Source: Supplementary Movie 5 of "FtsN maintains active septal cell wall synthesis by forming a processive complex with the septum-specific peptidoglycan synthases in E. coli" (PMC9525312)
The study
The authors use single-molecule tracking and other fluorescence imaging in live Escherichia coli to study the dynamics of FtsN, an essential cell division protein, at the septum (division site), and what those dynamics depend on.

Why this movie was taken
It is one of three example movies (3-5) of single-molecule tracking of full-length FtsN. FtsN carries an internal Halo tag (FtsN-Halo-SW), sparsely labelled with the dye JF646, so that single molecules appear as bright spots. The fusion is the only FtsN source; no drug treatment is stated for this movie. Epifluorescence, 647-nm excitation, focus about 250 nm above the cell bottom; the long exposure helps filter out fast-diffusing molecules. A cylindrical lens makes spot shape vary with depth. Single grey-scale panel. The yellow outline is presumably the cell outline; in the matching figure a yellow arrow marks the septal line scan. Signal outside the outline is not explained. One 100-ms exposure every 1 s, 0-150 s (clock printed). Scale bar 500 nm.

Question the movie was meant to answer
How does a single FtsN molecule at the septum behave over time?

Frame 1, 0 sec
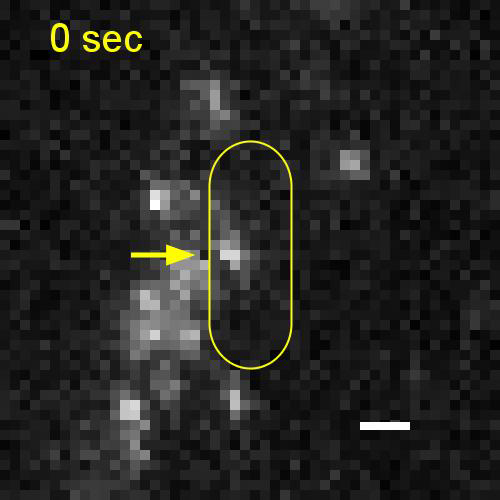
FtsN is a late-arriving, essential division protein that spans the inner membrane of E. coli once. From other work, its short cytoplasmic tail binds FtsA, which links it to treadmilling FtsZ filaments. In the periplasm, its E domain promotes activation of the septal wall synthase FtsWI, and its SPOR domain binds glycan strands stripped of their stem peptides. These contacts predict different behaviours: FtsN could be carried by FtsZ dynamics at tens of nanometres per second, move with active FtsWI at roughly 8 nm/s, sit still on denuded glycan, or diffuse away. Following one molecule around the septum, second by second, can separate these.

At the start, an FtsN molecule is probably already held at the division site: a compact spot lies at midcell, level with the arrow and toward one side of the cell. Staying that sharp through a 100-ms exposure argues against free membrane diffusion, which would smear it, but one frame cannot distinguish slow movement from immobility. The rest of the outlined cell is nearly dark, as sparse labelling predicts, although unlabelled FtsN should be there too. The spots and haze outside the outline may be FtsN in neighbouring cells, but no cell boundaries are shown there.

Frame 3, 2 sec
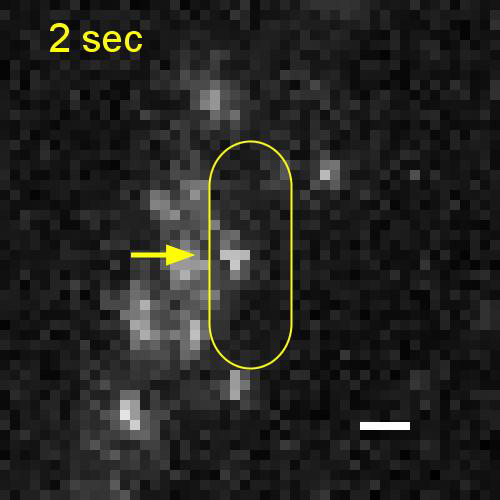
The FtsN molecule stays bound at the division site: its spot remains level with the arrow in all three exposures and holds its place to within about 100 nm, with no steady direction. This strengthens the case for tethering, because a single-pass protein diffusing freely in the inner membrane would probably wander several hundred nanometres in two seconds. Its small changes in shape and brightness are within photon noise.

Two seconds cannot identify the anchor. Riding with active FtsWI at 8 nm/s would carry FtsN only about 16 nm, and FtsZ treadmilling at 30 nm/s about 60 nm, both less than the spot's frame-to-frame uncertainty by eye. Binding to denuded glycan would give no displacement and also fits.

Outside the outline, a spot shifts by roughly 300 nm in the first second and then stays nearby. If it is one molecule, it is probably a more mobile FtsN in a neighbouring cell, but a second molecule could explain the jump.

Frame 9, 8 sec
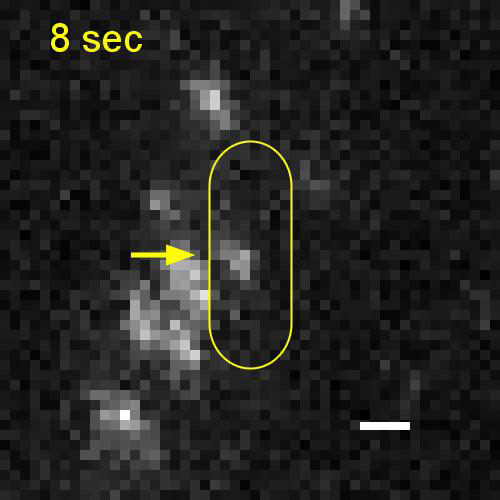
FtsN remains held at the division site: its spot appears at midcell in every exposure from 2 to 8 s. Its centre may have crept roughly 50 nm toward the cell's long axis, but that is about half a pixel, no more than its frame-to-frame scatter.

The longer wait starts to separate the candidate anchors. Steady transport by treadmilling FtsZ at about 30 nm/s should have carried FtsN some 180 nm around the septum, nearly two pixels, and no such shift appears. Foreshortening could hide part of it if the septum is already narrow, so this weakens that option without excluding it. Riding with active FtsWI at 8 nm/s predicts about 50 nm, so slow movement and immobility on denuded glycan both still fit.

Outside the outline, a spot just beyond the lower pole is gone after 2 s, and one beside the cell dims sharply after 5 s. Departure, bleaching or defocus could explain either.

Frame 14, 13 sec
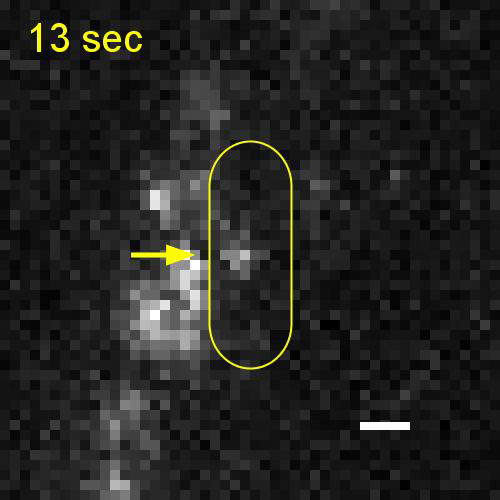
FtsN is still held at the division site: its spot stays level with the arrow in every exposure from 8 to 13 s. Any further creep toward the cell's long axis is below half a pixel (50 nm), within its scatter. Its brightness flickers, peaking at 11 s, but does not step up or down for good, so there is no sign of bleaching, release or a second molecule arriving.

The case against FtsZ-driven transport is now stronger. Thirteen seconds at about 30 nm/s would have carried FtsN nearly 400 nm, about half the cell width, and even on a narrowed septum that should probably show. Movement with active FtsWI at 8 nm/s predicts about 100 nm, now near what the eye can detect, so slow movement and immobility on denuded glycan both remain.

Outside the outline, the spot beyond the upper pole fades over several seconds. A single bleaching dye normally vanishes in one step, so several molecules or drift out of focus are likelier.

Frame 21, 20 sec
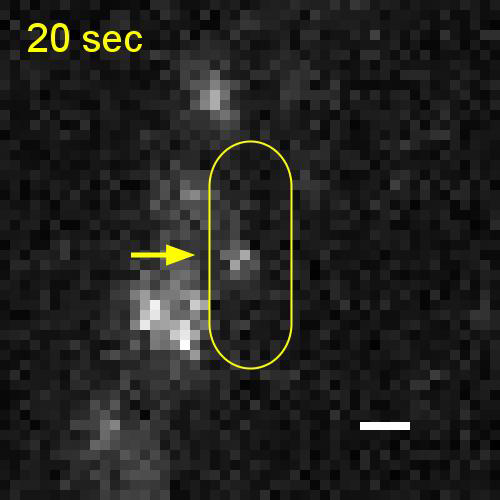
FtsN stays bound at the division site and makes no net progress over these seven seconds: its spot is at midcell, level with the arrow, in every exposure, and at 20 s lies within about 20 nm of where it was at 13 s. It dims at 15-16 s and is bright again by 19 s, so the molecule shows no lasting bleaching or release.

A second spot appears inside the outline at 17 s, in the cell's lower half, and is gone by 18 s. This is probably a mobile FtsN that lingered away from the septum for one exposure, so a stay of many seconds seems special to the division site, although signal from a neighbouring cell is possible.

Transport by FtsZ at 30 nm/s would have added about 200 nm, which is not seen. Since 0 s FtsN has moved only about 70 nm toward the cell's long axis, less than half of the 160 nm predicted for continuous riding with active FtsWI at 8 nm/s. Stop-and-go movement, or a hold on denuded glycan or inactive FtsWI, fits this interval better.

Outside the outline, signal beyond the upper pole returns by 14 s and flickers afterwards, so its earlier fading was not simply permanent bleaching. The bright signal beside midcell drops in one step between 16 and 17 s, as bleaching or release of a molecule would do.

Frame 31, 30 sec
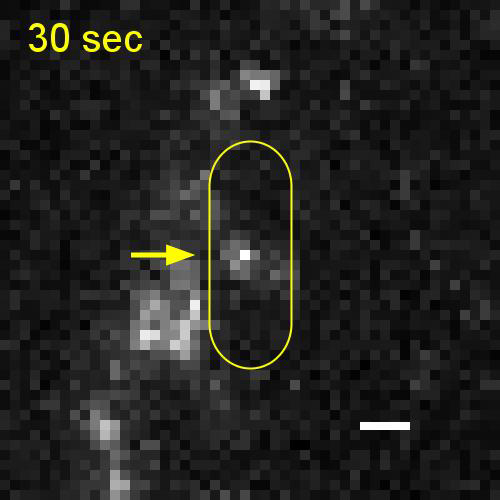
FtsN remains at the division site through 30 s but is no longer quite where it was: its spot, level with the arrow in every exposure, holds near 110-130 nm from the cell's long axis until about 26 s and then lies only about 60-75 nm from it at 29-30 s. The brightest point at 30 s is sharper, but brightness has fluctuated throughout, so a second labelled FtsN joining it is not implied.

Since 0 s the molecule has come about 110 nm nearer the axis, several times its frame-to-frame scatter of roughly 20 nm, so a fixed anchor for the whole 30 s is unlikely. The average is only 3-4 nm/s. Riding continuously with active FtsWI at 8 nm/s predicts about 240 nm, and FtsN lies close enough to the axis that foreshortening should hide little of it. Intermittent or unusually slow travel with the synthase, alternating with holds, fits best so far.

Faint patches appear inside the outline near the lower pole at 22 s, in the lower half at 25 s and across midcell at 30 s. These could be mobile FtsN caught briefly, or noise. Beyond the upper pole, a second spot seen during this interval persists to 30 s, probably FtsN in a neighbouring cell.

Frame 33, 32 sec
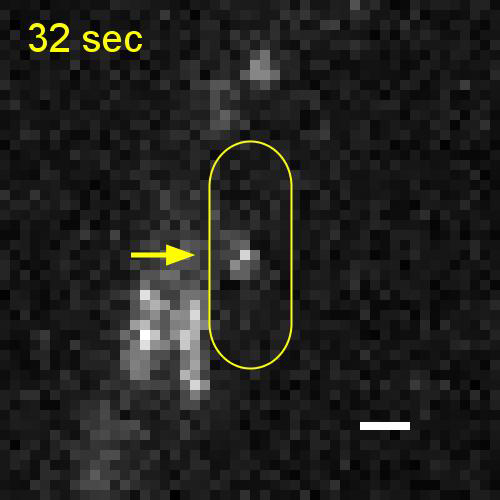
FtsN stays bound at the division site for another two seconds: its spot is level with the arrow at 30, 31 and 32 s, about 75-105 nm from the cell's long axis, with no net shift. It is dimmer than at 30 s but within its earlier range, so neither bleaching nor release is implied. Riding with active FtsWI would add only about 16 nm here, so this interval extends the dwell without testing whether FtsN is moving or held. The faint patch across midcell at 30 s is gone by 31 s, so it was noise or an FtsN molecule that did not stay.

Outside the outline, the bright signal beside the cell's lower half lengthens toward the lower pole by 32 s, forming two roughly parallel bands about 500 nm apart. These could be several FtsN molecules moving along the two sides of a neighbouring cell's envelope, but with no boundary shown there, a focus change or unrelated fluorescence also fits.

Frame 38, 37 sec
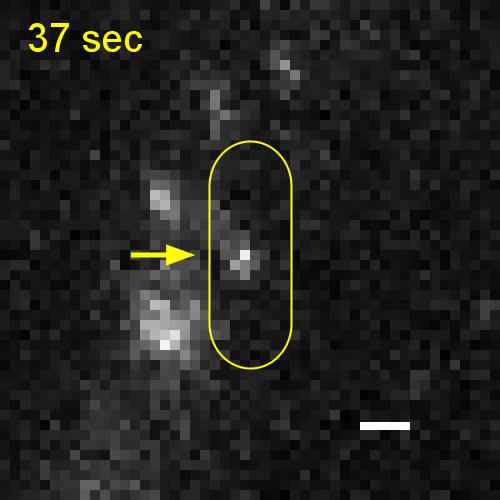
FtsN holds its place on the septum through 37 s: its spot is level with the arrow in all six exposures and its centre stays about 70-100 nm from the cell's long axis, with no net shift since about 30 s. It dims at 36 s and recovers by 37 s, so it has neither bleached nor left for good. Riding with active FtsWI at 8 nm/s would have added about 40 nm in this interval and should have begun to show, so FtsN is probably pausing here, perhaps on denuded glycan or in an inactive complex. Since 0 s it has gained only about 110 nm, roughly 3 nm/s, against about 300 nm for continuous riding.

Outside the outline, signals rearrange within seconds, in no common direction, while this FtsN holds still. The two bands beside the cell merge into a compact patch, which weakens my envelope reading. A spot separates beyond the lower pole by 34 s and is gone by 37 s. Beyond the upper pole, a spot is lost by 35 s and a weaker one appears about 250 nm away by 37 s. These could be mobile FtsN in neighbouring cells, though blinking or defocus also fits.

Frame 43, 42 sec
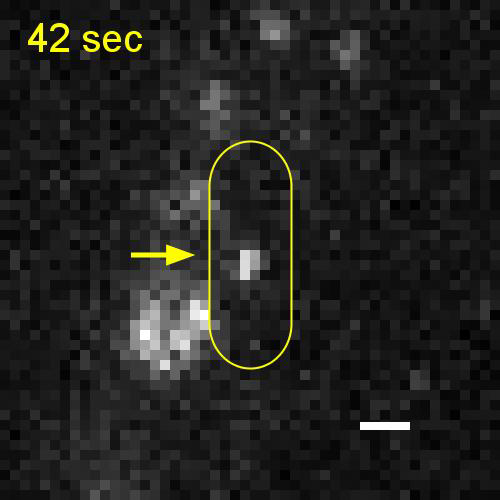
FtsN starts to move across the septum. Its spot stays level with the arrow, but after the hold near 75 nm from the cell's long axis its centre comes to about 40-50 nm by 39-40 s and about 20 nm by 42 s. That is some 50 nm in five seconds, about 7 nm/s, though so short a stretch leaves the speed uncertain by about 3 nm/s. It is close to the 8 nm/s of FtsWI making wall and well below the 30 nm/s of FtsZ-driven transport, both from other work (PMC10390529), so FtsN has probably joined, or resumed moving with, an active synthase complex. The spot dims at 41 s and recovers at 42 s, so it has not bleached or left for good.

Outside the outline, two spots lie beyond the upper pole at 41 and 42 s, and the signal beside the cell's upper half fades, returns and fades again. These may be FtsN molecules in other cells, blinking or moving through focus.

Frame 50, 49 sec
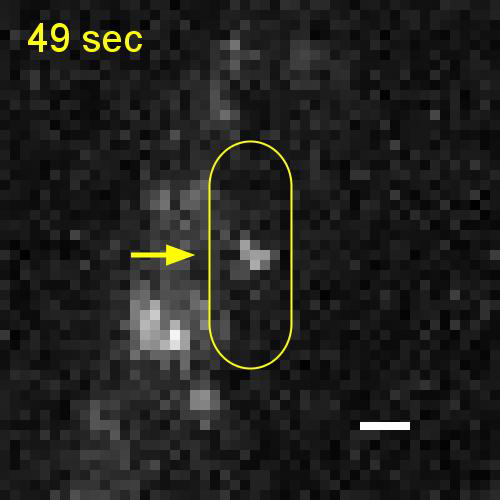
FtsN keeps moving around the septum and crosses the cell's long axis at about 42-43 s. Its spot stays level with the arrow, and its centre goes from about 20 nm short of the axis at 42 s to about 40-75 nm past it at 46-49 s. The speed since about 38 s is close to 10 nm/s. This is the part of the path where foreshortening is smallest, so it should be near the true speed around the septum. FtsN has now moved about 240 nm since 0 s, averaging 5 nm/s.

A fixed hold on denuded glycan cannot explain this movement. Its speed matches FtsN riding with active FtsWI, at about 8 nm/s, far better than FtsZ-driven transport at 30 nm/s, although speed alone does not identify the partner. The steady run now contrasts with the slow, halting progress of the first half-minute, so FtsN appears to have changed its state. Drift of the cell or stage could mimic movement, but the bright patch beside the cell does not shift the same way.

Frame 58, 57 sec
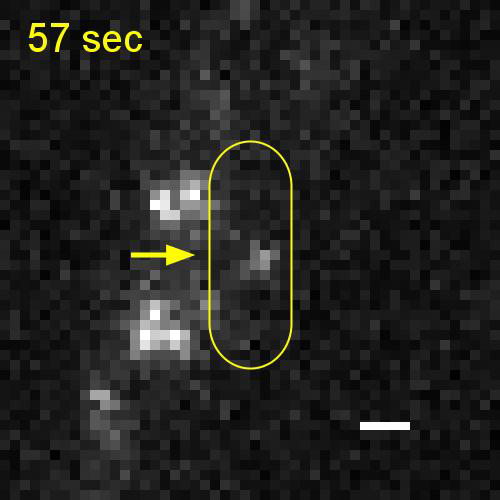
FtsN keeps moving around the septum, in the same direction as before. Its spot stays level with the arrow, but its centre goes from roughly 50 nm past the cell's long axis at 49 s to about 120-140 nm past it at 54-57 s. That is about 9 nm/s here, part of a run at about 11 nm/s from 38 to 55 s that has carried it some 200 nm. From 0 s the average is between 5 and 6 nm/s, because the run followed slower progress. This supports FtsN riding with active FtsWI over a fixed hold on denuded glycan, and FtsZ-driven transport remains too fast.

The molecule dims at 53-54 s and again at 56 s but is bright at 52 and 55 s, so it is flickering, not fading. Its spot, stretched along the cell's long axis by the cylindrical lens up to about 46 s, is now rounder and smaller, so it has probably also changed depth, as expected on a curved septum.

Outside the outline, the patch beside the cell's lower half flickers without a matching shift, which argues weakly against stage drift. Beside the upper half, two bright spots flare at 57 s, perhaps FtsN in a neighbouring cell.

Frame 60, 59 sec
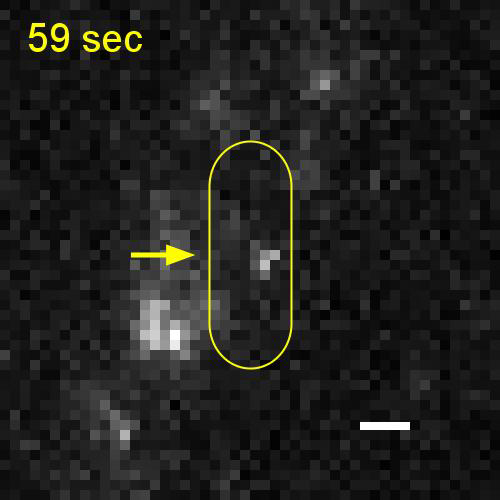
FtsN stays bound at the division site, and its position still fits movement around the septum. Its spot remains level with the arrow, with its centre roughly 150-160 nm past the cell's long axis at 58 and 59 s. That is a little beyond 57 s, but riding with active FtsWI at 8 nm/s predicts only about 16 nm in two seconds, less than the scatter, so this interval cannot say whether the run continues.

The molecule brightens sharply at 58 s and falls back at 59 s, so the dye has not bleached and the flicker continues.

Beside the cell's upper half, the two spots seen at 57 s collapse into faint haze by 58 s, while the patch beside the lower half persists. Mobile FtsN held only briefly in a neighbouring cell could explain that loss, but so could blinking or bleaching.

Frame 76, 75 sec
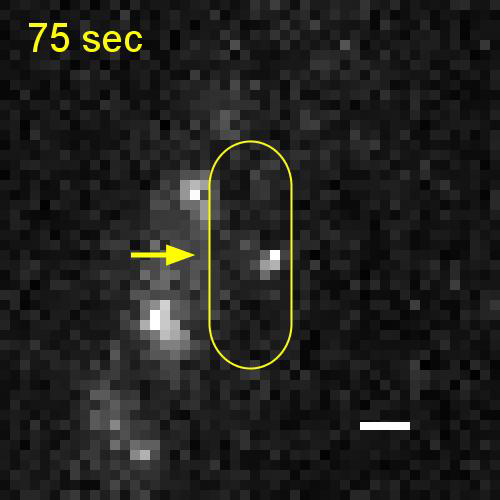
FtsN goes on moving around the septum in the same direction, but more slowly. Its spot is level with the arrow throughout, and its centre goes from about 160 nm past the cell's long axis at 59-60 s to about 225 nm past it at 73-75 s. That is about 4 nm/s in projection, less than half of the 11 nm/s at 38-55 s.

Some of the slowing is probably geometry, because this far from the axis the septum curves away in depth. On a septum about 600 nm wide the speed along the arc would be roughly 5 nm/s, still below the earlier run. FtsN may therefore be riding a slower synthase complex, or one that stops and starts. Since 0 s it has crossed about 410 nm, averaging 5-6 nm/s, and at no point has it been as fast as FtsZ-driven transport for long.

Beside the cell's upper half, a compact spot is present at 60-61 s, fades at 62-63 s, returns at 64 s, dims at 67 s and is bright again from 70 s near the same place. Blinking or repeated binding of FtsN in a neighbouring cell fits this better than one brief visit.

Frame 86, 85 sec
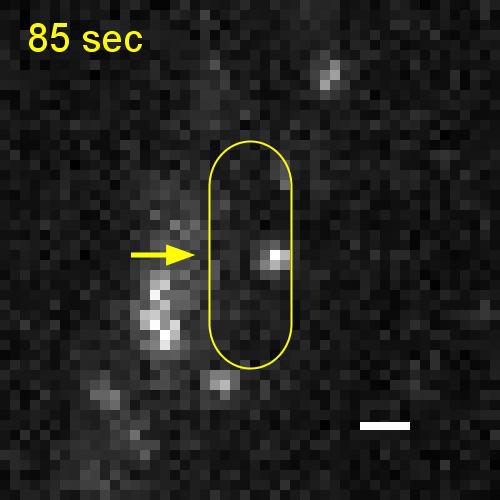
FtsN probably stays bound at the septum, although its signal nearly vanishes for a moment. The spot dims strongly at 80 and 82 s, then recovers at 83 s and is bright and compact again at 85 s, level with the arrow. Its return near the same place fits dye blinking or a brief loss of focus better than release. Replacement by another labelled FtsN cannot be excluded, but is less likely with sparse labelling.

At 85 s its centre lies roughly 265 nm past the cell's long axis, about 40 nm beyond 75 s. The slow movement seen since 60 s therefore continues at about 4 nm/s in projection. Riding continuously with active FtsWI at 8 nm/s predicts about 80 nm of arc, some of which may be hidden in depth near the septal edge.

A spot appears beyond the lower pole by 83 s and lies about 200 nm away by 85 s, perhaps a mobile FtsN in another cell.

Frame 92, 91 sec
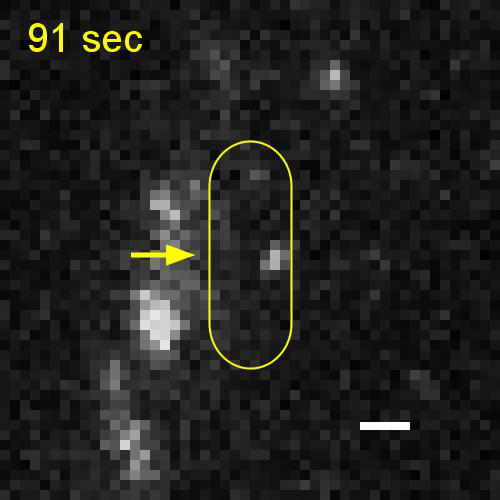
FtsN stays bound at the septum and its slow advance is no longer measurable: its spot is level with the arrow in every exposure from 85 to 91 s, about 260-285 nm past the cell's long axis, with no net shift. Six seconds of riding with active FtsWI at 8 nm/s predicts only about 50 nm of arc, so this alone cannot separate a pause from slow movement. If the septum were nearly full width, foreshortening here would be modest; if it is only about 600 nm wide, FtsN is close to its edge and further travel would be almost entirely in depth. FtsN has covered about 460 nm across the septum since 0 s, averaging 5 nm/s in projection and more along the arc.

The molecule stays visible throughout, flaring at 88 s, which fits the near-loss at 80-82 s having been transient.

Beyond the lower pole, a spot shifts by roughly 200 nm between 85 and 86 s and is gone by 87 s, perhaps a mobile FtsN in another cell.

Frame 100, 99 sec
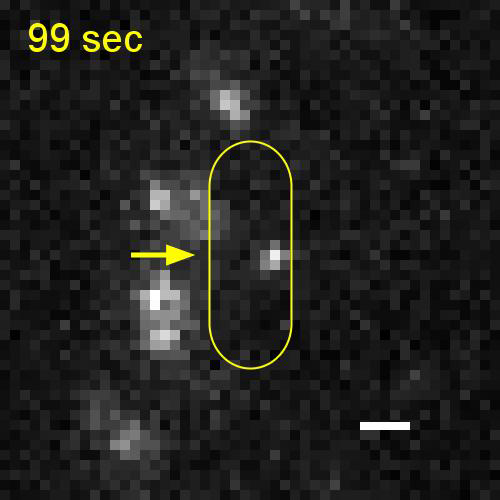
FtsN reaches its farthest point across the septum and gets no farther. Its spot is level with the arrow in every exposure from 91 to 99 s; its centre is about 290 nm past the cell's long axis at 94-96 s and about 250 nm past it at 99 s. It dims at 95 s and is bright and compact at 96 and 99 s, so there is no lasting bleaching or release.

Since 85 s there has been no net advance. Riding with active FtsWI at 8 nm/s predicts about 110 nm of arc in that time, of which roughly 80 nm should show on a nearly full-width septum. A pause, perhaps in wall synthesis or with FtsN held on denuded glycan, would explain this. So would a narrower septum: if it is centred on the cell's axis and about 600 nm wide, FtsN is at its edge. The smaller distance at 99 s could be scatter or the beginning of a return.

Outside the outline, the patch beside the cell's lower half shows two peaks about 350 nm apart by 98 s, suggesting several labelled molecules there.

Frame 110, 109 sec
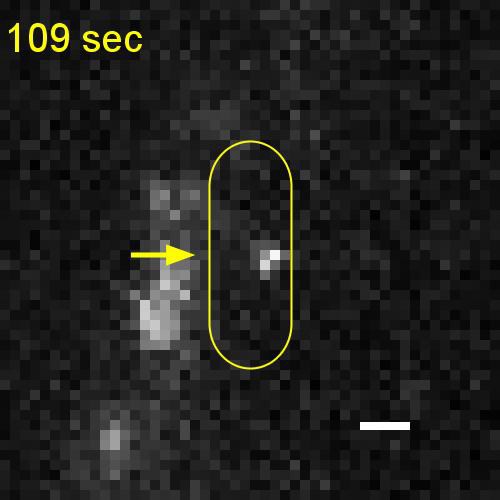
FtsN stays bound at the septum but is now moving back toward the cell's long axis. Its spot is level with the arrow throughout, and its centre goes from about 250-270 nm past the axis at 99-103 s to about 210 nm past it at 108-109 s. Compared with about 290 nm at 94-96 s, it has come back some 80 nm, well beyond its scatter, at about 4 nm/s. A faint spot on the far side of the cell keeps its place meanwhile, so stage drift is not the cause. FtsN almost disappears at 104 s but is bright again near the same place by 106 s, so blinking or brief defocus is likelier than release and replacement.

Two readings fit. FtsN may have reversed along the same side of the septum, perhaps by changing to a synthase complex travelling the other way. Or it may have kept its direction and rounded the edge of a septum about 600 nm wide, so that its path now projects back toward the axis. The speed is in the range of synthase-linked movement either way, and too slow for FtsZ-driven transport.

Beyond the upper pole, a spot dims, brightens by 106 s and is nearly lost at 109 s, perhaps FtsN blinking or moving in another cell.

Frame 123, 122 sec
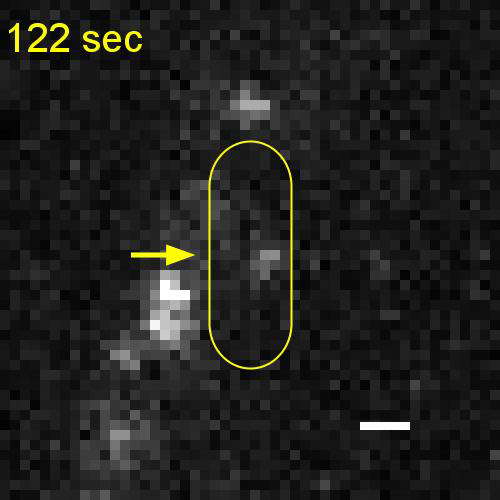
FtsN finishes its return and then stops. Its spot stays near the arrow's level, and its centre goes from about 200 nm past the cell's long axis at 109 s to about 175 nm past it at 114 s, where it remains to 122 s. The backward run since 96 s therefore covered about 115 nm in 18 s, between 5 and 6 nm/s, and ended in a hold lasting at least eight seconds. Riding with active FtsWI at 8 nm/s would have added about 65 nm in that time, so FtsN has probably changed state again, to denuded glycan or to a stalled synthase complex.

Its spot is about as compact as when it passed this place on the way out, at 60-65 s. On the opposite side of the septum, farther from the focal plane, it should look broader. This weakly favours a reversal along the same side over travel around the edge.

FtsN is bright from 114 to 119 s and dimmer by 122 s. Earlier dips reversed, so this one does not yet mean bleaching or release.

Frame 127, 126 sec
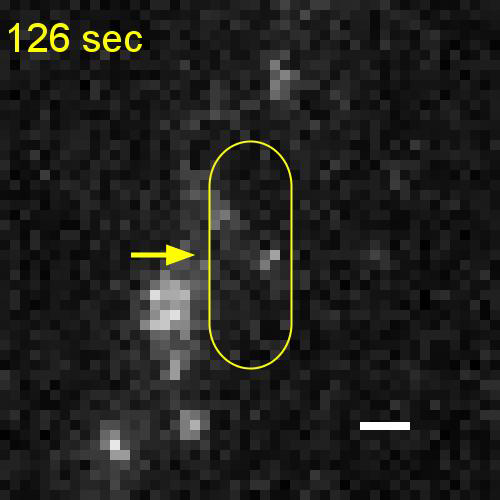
FtsN stays held at the septum where its backward run ended. Its spot is near the arrow's level in every exposure, with its centre about 165-210 nm past the cell's long axis, close to its place since 114 s. A sharp brightening at 123 s shows that the dim signal at 122 s was not bleaching.

The hold has now lasted about 12 s, during which riding with active FtsWI at 8 nm/s would have covered nearly 100 nm of arc. FtsN is far enough from the edge it reached at 94-96 s that much of this should show. A hold on denuded glycan, or in a synthase complex that is not making wall, is therefore likelier than continued travel.

Outside the outline, a spot below the bright patch shifts about 500 nm between 122 and 125 s, and the one beyond the upper pole shifts roughly 300 nm, while the patch and the septal FtsN hold still. This argues against stage drift and suggests mobile FtsN in other cells, though blinking of separate molecules also fits.

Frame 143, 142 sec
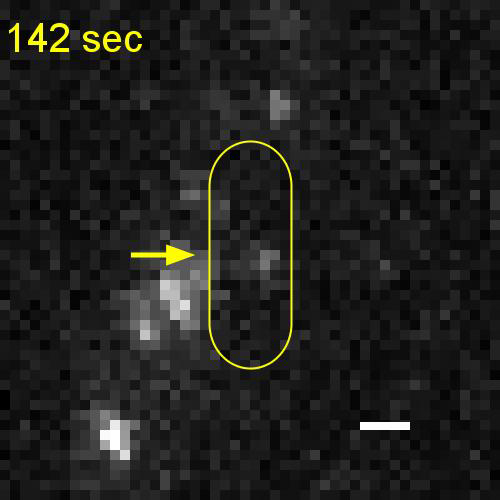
FtsN remains held at the septum through 142 s. Its spot lies near the arrow's level in every exposure shown, and its centre stays about 150-190 nm past the cell's long axis in nearly all of them, with no significant trend. The hold begun at about 114 s has now lasted 28 s.

In this interval alone, riding with active FtsWI at 8 nm/s should have carried FtsN about 130 nm along the arc, enough to bring it visibly nearer the axis had it been travelling around the far side. It did not. Whatever path the backward run took, FtsN is now stationary, probably bound to denuded glycan or in a stalled synthase complex; position alone cannot tell these apart.

The molecule dims at 133-134 s, is bright again at 139 s and is dim at 142 s, so neither release nor bleaching is implied. Its signal is on average weaker than before 122 s, perhaps because of a small change of focus or in the dye.

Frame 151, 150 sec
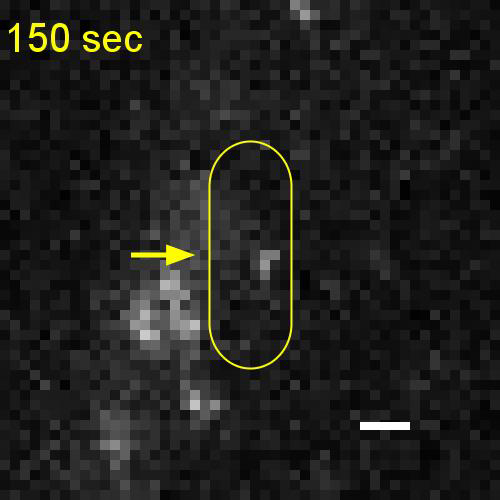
FtsN is still held at the septum when the movie ends. Its spot lies near the arrow's level in every exposure shown from 142 to 150 s, about 145-180 nm past the cell's long axis, without net movement. It brightens at 143 and 146 s and dims at 149 s, so the dim signal at 142 s was again reversible.

FtsN has therefore probably stayed at the septum for at least 150 s, unless a labelled replacement arrived during a dip, and it changed its behaviour several times. It advanced slowly and haltingly at about 3 nm/s until 38 s, ran at about 11 nm/s until 55 s, and slowed to about 4 nm/s until about 95 s. It then came back about 115 nm at 5-6 nm/s until about 114 s and held still for the last 36 s. In that final hold, continuous travel with active FtsWI at 8 nm/s would have covered nearly 290 nm. Synthase-linked movement at changing speeds, interrupted by holds on denuded glycan or in a stalled complex, fits best, although position alone cannot identify the partner.

